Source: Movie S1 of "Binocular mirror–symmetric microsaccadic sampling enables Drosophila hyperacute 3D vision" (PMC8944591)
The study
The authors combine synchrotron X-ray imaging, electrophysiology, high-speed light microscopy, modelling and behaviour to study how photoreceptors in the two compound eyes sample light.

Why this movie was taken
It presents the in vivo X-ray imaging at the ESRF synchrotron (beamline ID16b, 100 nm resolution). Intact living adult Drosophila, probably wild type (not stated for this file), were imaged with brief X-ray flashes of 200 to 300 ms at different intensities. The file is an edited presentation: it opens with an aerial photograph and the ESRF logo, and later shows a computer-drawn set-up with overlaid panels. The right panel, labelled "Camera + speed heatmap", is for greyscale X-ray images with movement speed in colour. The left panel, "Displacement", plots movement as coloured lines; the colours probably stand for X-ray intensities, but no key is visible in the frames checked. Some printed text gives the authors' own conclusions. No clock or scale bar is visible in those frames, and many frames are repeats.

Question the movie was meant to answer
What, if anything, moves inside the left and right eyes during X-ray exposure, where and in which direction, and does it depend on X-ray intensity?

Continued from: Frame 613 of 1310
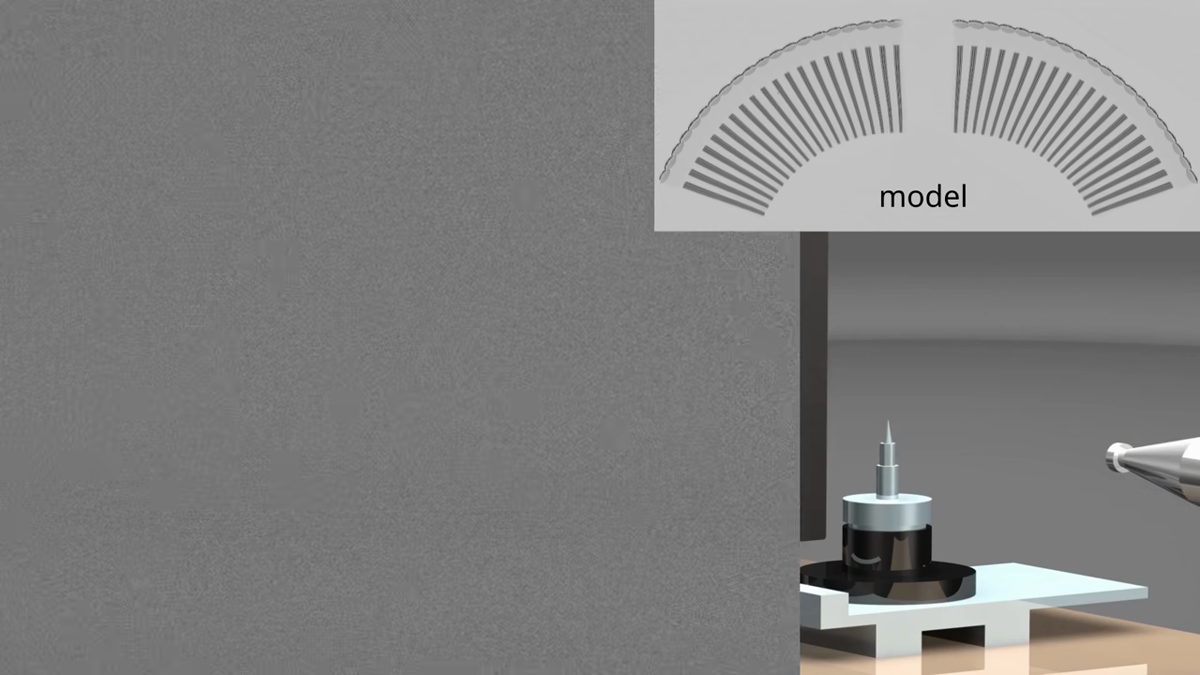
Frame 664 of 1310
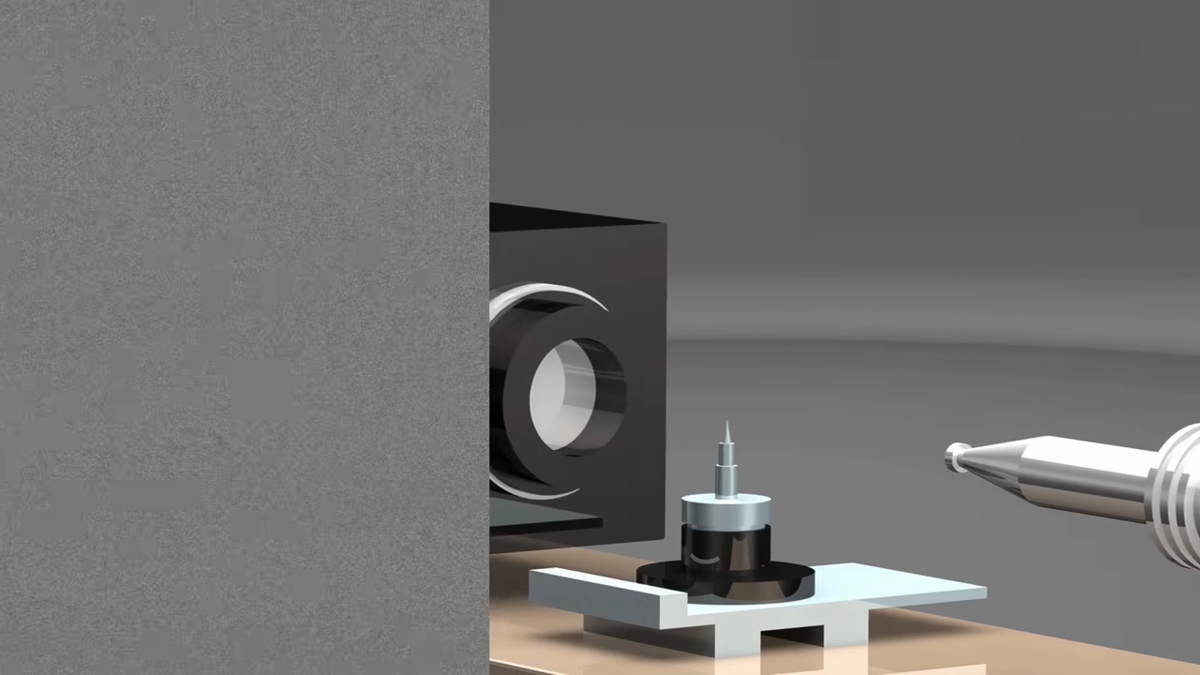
The drawn photoreceptors relax a third time after the beam ends, with columns in both eyes slipping slightly away from the midline under fixed lenses and then holding still until the model is removed. The living eyes are unexposed throughout: the camera shows only noise and faint ripples that match no anatomy, so their own recovery remains unseen.

The drawing has served as a prediction, and what it still lacks is how strongly the cells respond to different X-ray intensities. In other work, each R1-R6 rhabdomere holds about 30,000 microvilli, and each microvillus that absorbs a photon produces one quantum bump and is then briefly refractory. If contraction sums over activated microvilli, movement should grow and start faster with intensity, then level off as fewer microvilli remain available. Damage would more likely accumulate from flash to flash and fail to reverse. Graded size alone would not exclude retinal muscle, which could also be driven by photoreceptor output.

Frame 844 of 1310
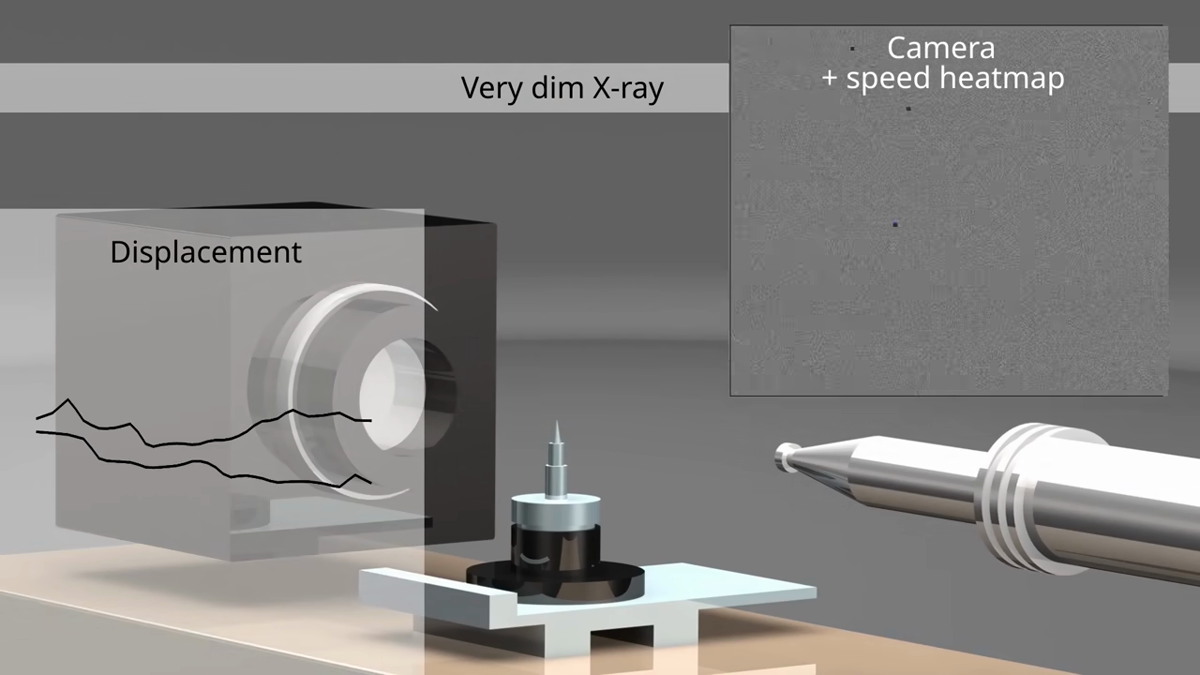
Under very dim X-rays, the living eyes show no clear photoreceptor swing. This is the first plotted tissue response, and most speed marks are few, slow and scattered across the head. One short burst early in the flash instead covers the whole field with fast and slow marks, including empty space outside the head, so it must be tracking failure in a noisy image rather than movement. The thin displacement traces spread in different directions without a common early step.

Two heavy lines, probably averages for the left and right eyes, start slightly apart, wander and end further apart. That could be a weak opposite movement, but the gap lies within the scatter of the thin traces, so tracking error explains it equally well.

If X-rays act through phototransduction, this beam probably activates too few microvilli for their small contractions to add up to a visible shift. Single quantum bumps could still occur unseen. The flash provides a near-threshold baseline: brighter beams should now produce a faster, coordinated, mirror-image shift confined to the eyes.

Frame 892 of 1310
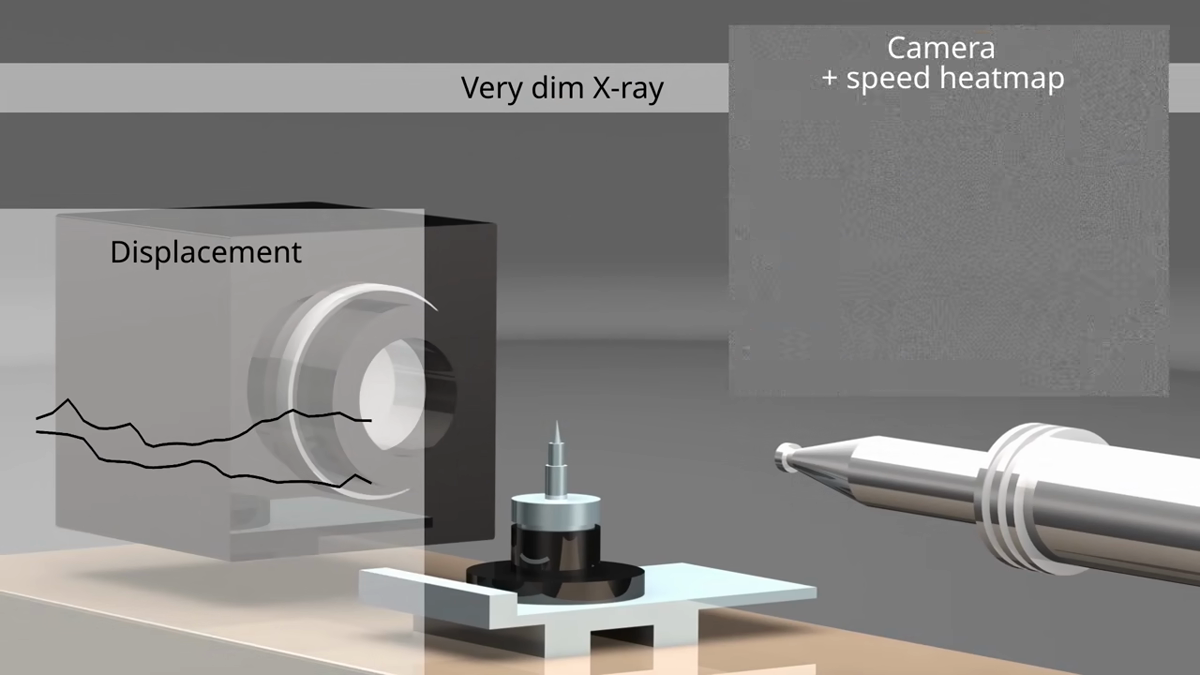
The fly's eyes are unexposed after the very dim flash. The camera holds only noise and faint patches matching no anatomy, the last few speed marks have gone, and the displacement lines are frozen. No tissue movement is being measured, so neither recovery nor continued drift can be judged.

The finished lines weaken the idea of a weak opposite movement. If they represent the two eyes, one wanders and ends about where it began, while the other drifts slowly, accounting for nearly all the separation. Mirror-image photoreceptor contraction should shift both eyes similarly and early, so tracking error or slow tissue drift is more likely.

In other work, fly quantum bumps last tens of milliseconds, and used microvilli become available again within a few hundred. Any microvilli this beam activated should therefore recover quickly, probably leaving the photoreceptors near rest for a brighter flash, although the edited movie does not reveal the true pause.

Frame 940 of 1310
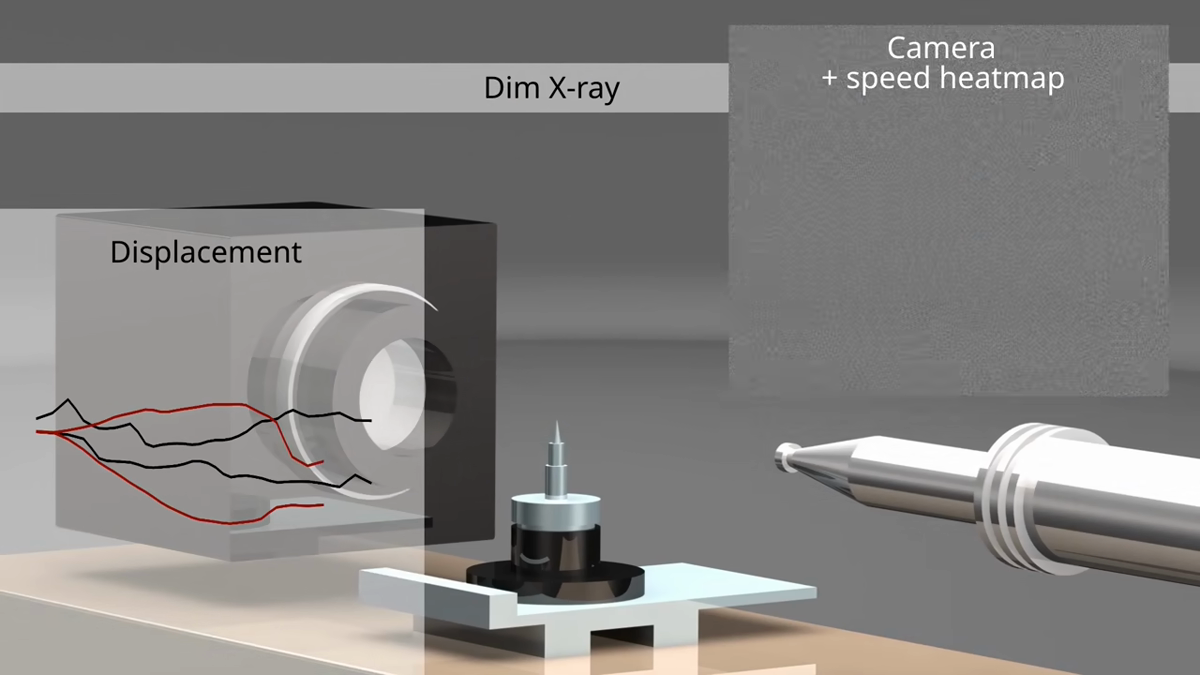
The living eyes now give their first coordinated plotted response: under the brighter dim beam, tissue in the two eyes moves early in opposite directions. The thin traces split into two bundles soon after onset, and their averages diverge smoothly, well beyond the very dim drift, before levelling off. In the images, the inner edge of one eye shifts clearly outward, away from the midline, and slightly forward; the opposite eye shifts much less, outward the other way. This fits more activated microvilli adding their contractions, although brighter images also improve tracking.

The fastest coherent movement lies in the more mobile eye; the opposite eye shows mainly scattered marks, then a few slow ones along its inner side. A brief shower of fast marks reaching beyond the head is probably tracking noise. Movement next fades from the eyes and appears beside the midline, so it is not confined to the retinas as predicted; photoreceptor contraction may pull on deeper tissue, or muscles may act separately.

The averages draw together before the beam ends, one falling sharply past its starting level. The eye tissue shows no matching return and some individual traces jump at that moment, so lost tracking is likelier than relaxation. The early timing favours phototransduction, but cannot exclude retinal muscle.

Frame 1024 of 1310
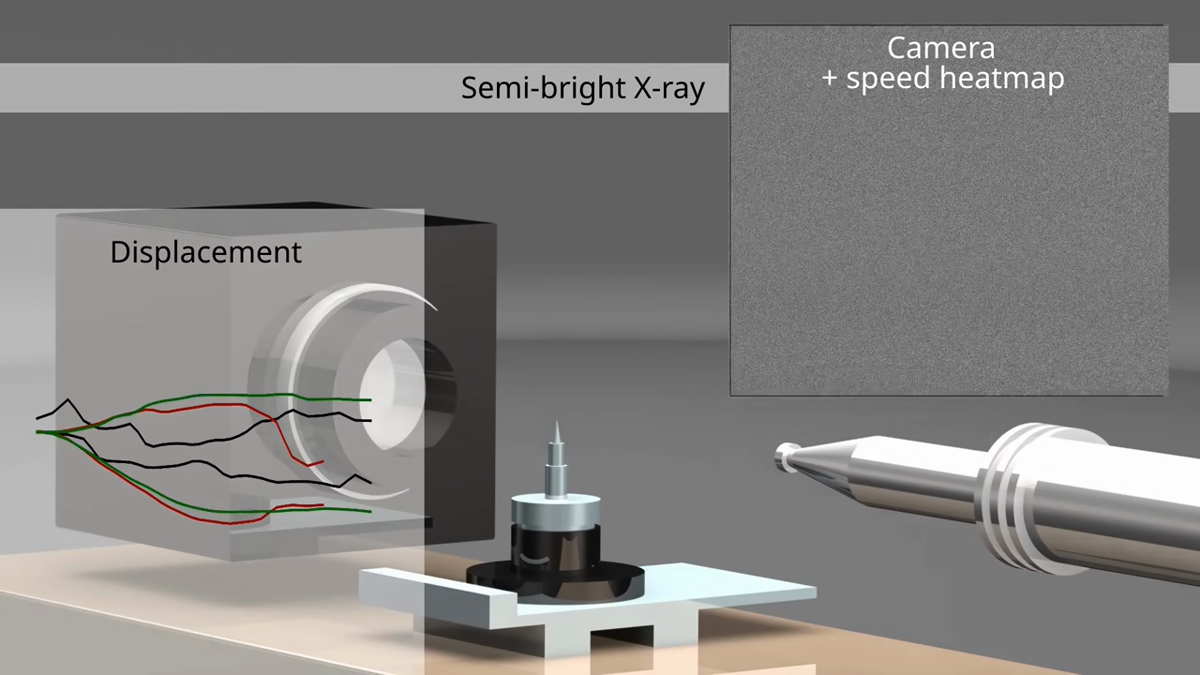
The eyes give a cleaner response under the semi-bright beam: tissue probably belonging to the two eyes shifts early in opposite directions, then holds its new position until exposure ends. Coherent movement is again strongest in and beside one eye, with smaller patches near the inner edge of the other, and has stopped while the beam is still on. A fast shift and plateau fits phototransduction-driven contraction reaching a steady state better than heating, which should keep building. The head outline stays put, but retinal muscle remains possible.

The averages separate about as far, and about as fast, as the dim-beam averages did, so the predicted growth with intensity is not clear here. Contraction may already be near its ceiling. The sustained plateau makes lost tracking a likelier cause of the dim response's late collapse. One direction's traces split into larger and smaller shifts, so tissue probably moves unevenly within that eye. Dark recovery remains unseen.

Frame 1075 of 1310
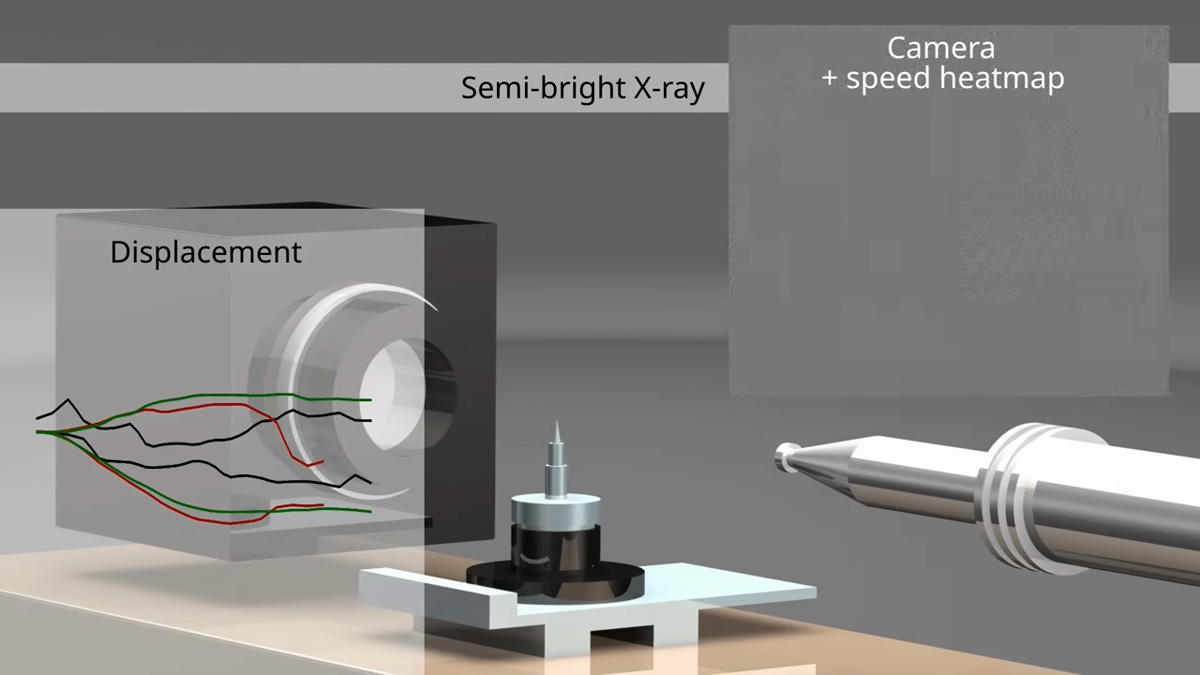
The eyes are again unexposed, so their photoreceptors' recovery in the dark cannot be followed: the camera holds only noise, with faint ripples that match no anatomy, and the displacement averages from the three flashes are frozen.

Those averages, probably one per eye, show a feature not yet noted. Under both the dim and semi-bright beams, one moves at least twice as far as the other. Photoreceptor contraction alone should shift two mirror-image eyes about equally. Sideways drift of the whole head accounts for little of this, because the front and rear cuticle moved no more than about a tenth as far as the inner edge of the more mobile eye. The eyes therefore seem to respond unequally. Under the semi-bright beam the weaker eye also shifts mostly forward rather than sideways, so traces that plot sideways motion would understate it. A head turned slightly to the beam, or unequal retinal muscle pull, could contribute. The opposite directions still point to movement inside the head.

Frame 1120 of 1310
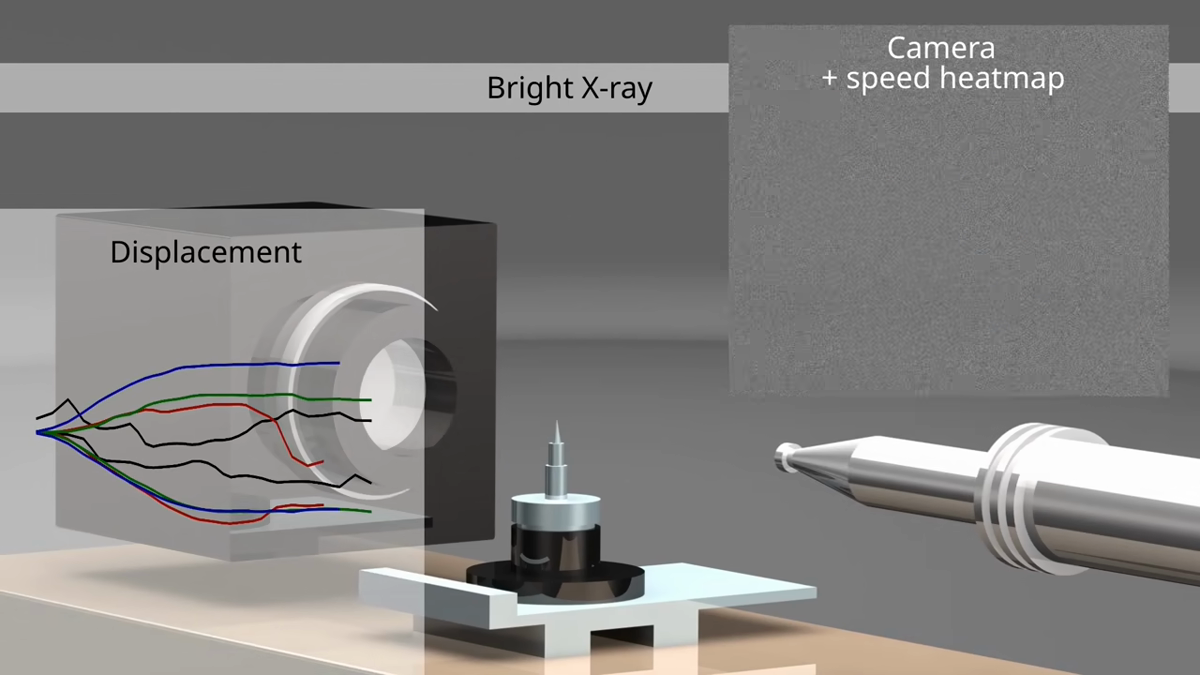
Under the bright beam, the eyes give their most balanced response: tissue in the two eyes moves early in opposite directions, slows, then holds its shift until exposure ends. The inner edges of both eyes move outward and forward while the cuticle stays still, placing the motion inside the head. Early movement is broad and coherent in one eye and patchier toward the front of the other.

The averages, probably one per eye, now shift almost equally. This weakens a fixed head turn as the cause of the earlier inequality and suggests that one eye's movement was recruited only by the brighter beam. Their separation exceeds the semi-bright response by about a quarter, so contraction was not fully at its ceiling, but such modest growth fits microvilli nearing saturation.

Midway through the plateau, fast marks briefly scatter across much of the head without any step in the traces, so tracking error or jitter is likelier than a second contraction. Slower marks then linger around the midline, as under the dim beam, while the eyes themselves are still; deeper tissue may be settling after the retinas pulled on it. The eyes stop moving before the beam does, which argues against steady heating; retinal muscle remains possible, and dark recovery unseen.

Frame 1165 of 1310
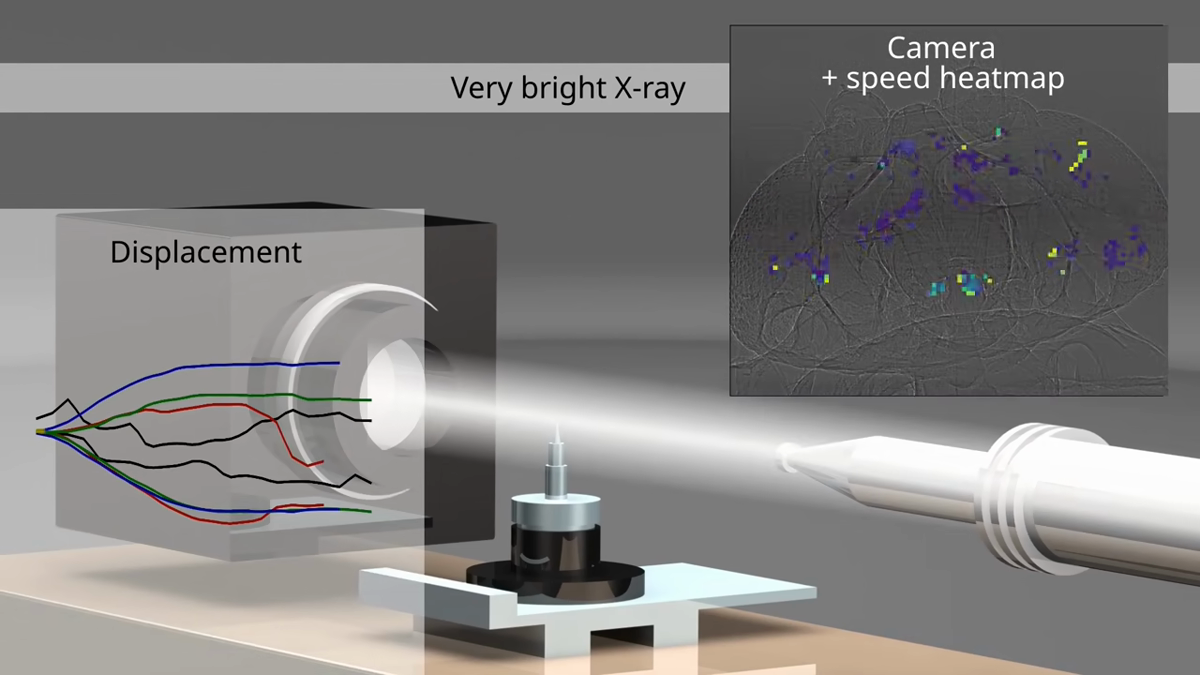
The eyes have just been re-exposed, now to the very bright beam, after a dark spell in which photoreceptor recovery again went unseen. At this first moment the tissue shows no coordinated swing: slow marks are scattered through both eyes and the front and middle of the head, a few fast ones sit in one eye and near the midline, and the new displacement traces have barely left their origin. Tracking noise or slight whole-head motion could explain this pattern. Phototransduction needs a few milliseconds to cleave PIP2, so a lag is expected.

The frozen bright-beam averages refine the last note: nearly all the growth over the semi-bright response came from one average, while the other stopped where it had before. One eye may have been at its limit while the other was still being recruited; head drift is an unlikely cause, because the cuticle barely moved during that flash. If microvilli are nearly saturated, this flash should probably bring a faster rise but little extra movement.

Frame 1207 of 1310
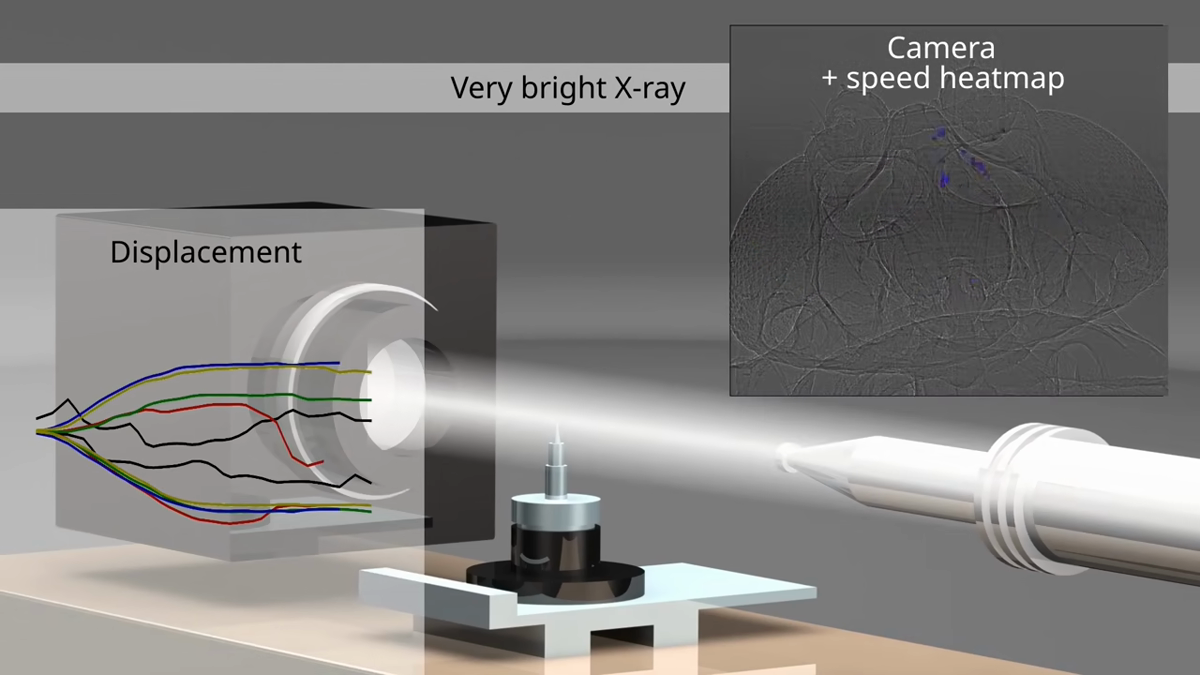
The eyes give their most clearly bilateral response: under the very bright beam, tissue in both swings early in opposite directions, slows, and holds its shift while exposure continues. The inner edges of both eyes move outward and the front of the brain between them moves backward, while the head's cuticle stays still. Early motion spreads across the front of the head, then concentrates in the two eyes before dying away. Thin, near-symmetrical bands running inward from the eyes also move, probably brain or air-sac borders tugged by the retinas.

The averages rise almost exactly as under the bright beam and settle at a similar or slightly smaller separation. The faster rise I predicted is therefore not evident. A ceiling fits microvilli nearing saturation or elastic tissue resisting further shift, and a steady hold argues against progressive heating or damage. Retinal muscle remains possible.

Small patches near the rear midline move from onset, and a few slow marks appear late between the antennae; both probably reflect separate muscle activity or tracking error, since the averages barely change late on.

